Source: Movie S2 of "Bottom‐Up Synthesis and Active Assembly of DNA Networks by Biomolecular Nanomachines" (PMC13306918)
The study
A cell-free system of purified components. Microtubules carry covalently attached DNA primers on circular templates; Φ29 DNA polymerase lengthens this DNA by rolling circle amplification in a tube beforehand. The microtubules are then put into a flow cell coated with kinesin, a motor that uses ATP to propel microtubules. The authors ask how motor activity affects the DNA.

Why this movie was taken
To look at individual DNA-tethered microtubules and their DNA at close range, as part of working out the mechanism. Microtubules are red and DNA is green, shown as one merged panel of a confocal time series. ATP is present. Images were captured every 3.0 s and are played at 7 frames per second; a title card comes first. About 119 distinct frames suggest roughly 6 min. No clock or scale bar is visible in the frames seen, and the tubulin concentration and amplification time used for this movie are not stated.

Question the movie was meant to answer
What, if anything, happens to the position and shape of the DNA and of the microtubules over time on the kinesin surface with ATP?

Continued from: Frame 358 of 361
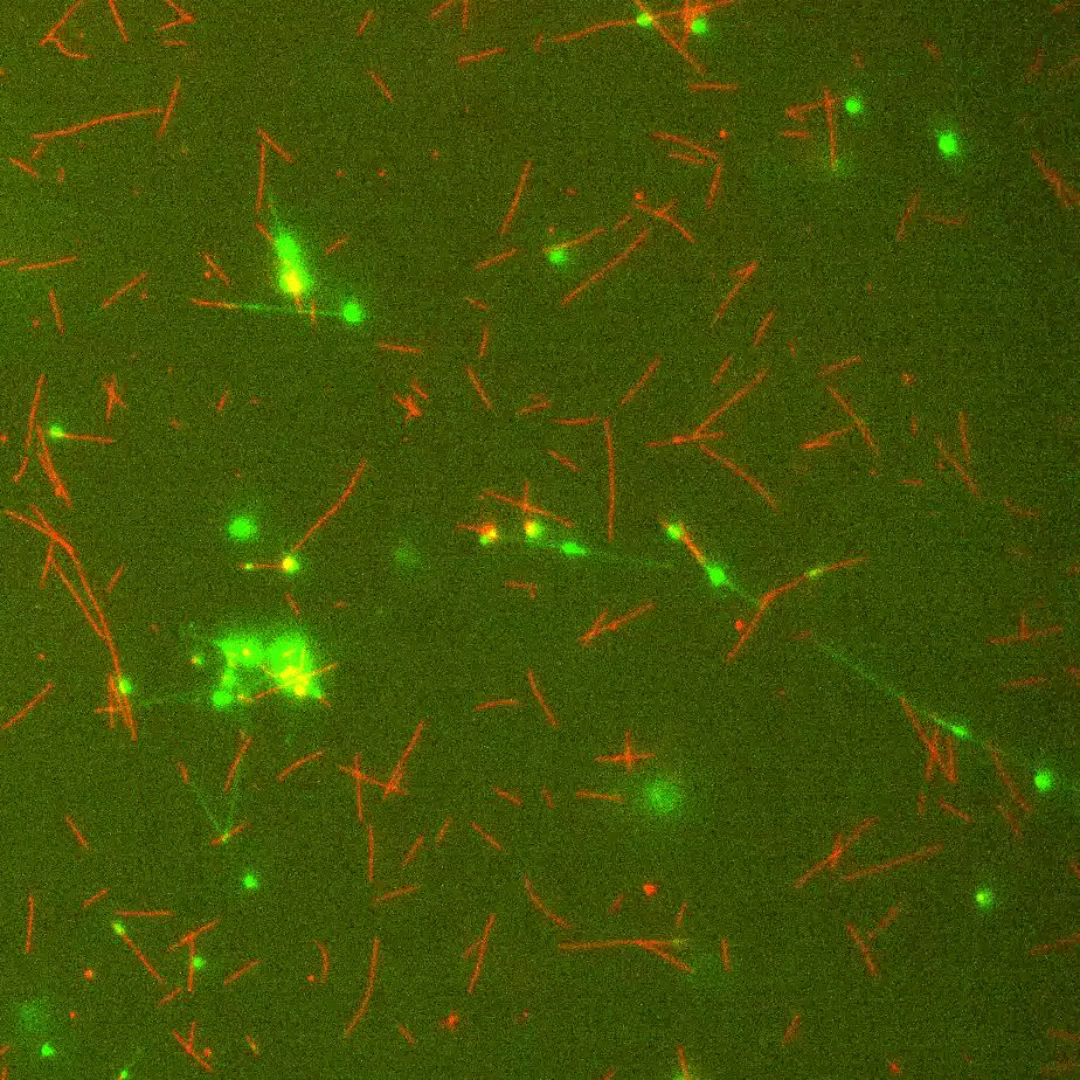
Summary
Φ29 polymerase has built long DNA tethered to microtubules, and surface-bound kinesins use ATP to push these carriers. If the DNA catches elsewhere, the same motors stretch it. The file shows 42 images 3 s apart, about 2 min, although its card announces 70.

Free microtubules glide at about 0.6 µm/s throughout, and compact DNA globules trail their carriers at nearly full speed. The long thread was already extended in the first image. Over the movie its carrier creeps about 9 µm, roughly eight times slower than free neighbours, with stalls. The distance to a fixed outermost globule grows from about 47 to 56 µm. After about 20 s the globule nearest that end jumps back just over 3 µm, and the DNA beyond it swings sideways onto the fixed globule, so a contact slipped and another caught. One image earlier, two globules below the cluster jump 2 to 3 µm toward a slow, DNA-carrying microtubule, probably a similar slip.

In the last minute a microtubule crosses a fixed globule beside the comet and draws out a second thread, about 10 µm long, slowing sharply as it lengthens. A travelling load pulls the long thread sideways. Curved microtubules circle the comet's blunt end.

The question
Largely answered. Kinesins carry loosely held DNA as compact coils, but they extend DNA that is held elsewhere, while its carrier slows or stalls. Frames 202, 225, 283 and 328 show slow lengthening. The clearest evidence for stretching between microtubule and surface is the second thread: it forms by frame 283 between a departing microtubule and a stationary globule, and its carrier's steps fall from about 2 to 0.2 µm per image by frame 328. Frames 211 and 215 show slips with recoil, and frame 358 a thread pulled out of line, so that stretch is not glued to the glass. Most microtubules stay nearly straight; those held at the comet are bent into circles of about 2 µm radius.

The long thread's initial extension was not seen. Surface anchoring is inferred from stillness, tension was not measured, and no ATP-free control is shown.

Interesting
1. The long thread does not lengthen evenly. The segment next to its carrier stays near 8 µm, while the next one loses over 2 µm in the slip and then regains about 4 µm. Globules along the thread may be condensed stores, or joins between molecules, that slip or pay out DNA. Rolling circle products can condense with magnesium pyrophosphate [PMC8450075]. Moderate confidence in the pattern, low in the cause. Two-colour DNA and pyrophosphatase would test this.

2. Attachment seems to matter more than globule size: a large globule travels over 30 µm until it meets the long thread, while small ones stay fixed. DNA may stick to exposed glass or to kinesin itself. Fairly confident in the contrast, unsure of the anchor. Changing salt, surface blocking or kinesin density, or adding competitor DNA, would help.

3. A travelling, DNA-loaded microtubule snags and deflects the long thread without visibly breaking it. Entanglement could link separate carriers into a pulling network. Moderately confident. Cutting the thread by laser or nuclease should release the slowed filaments and make the DNA recoil.

4. At the comet a microtubule circles clockwise, and later ones circle anticlockwise, each turn taking about 20 to 25 s, near gliding speed. Simulations of motor-driven filaments pinned at one end also give steady rotation or reversals [PMC12056559]. Confident in the circling; that DNA is the pin is a guess. Nuclease should free the filaments.

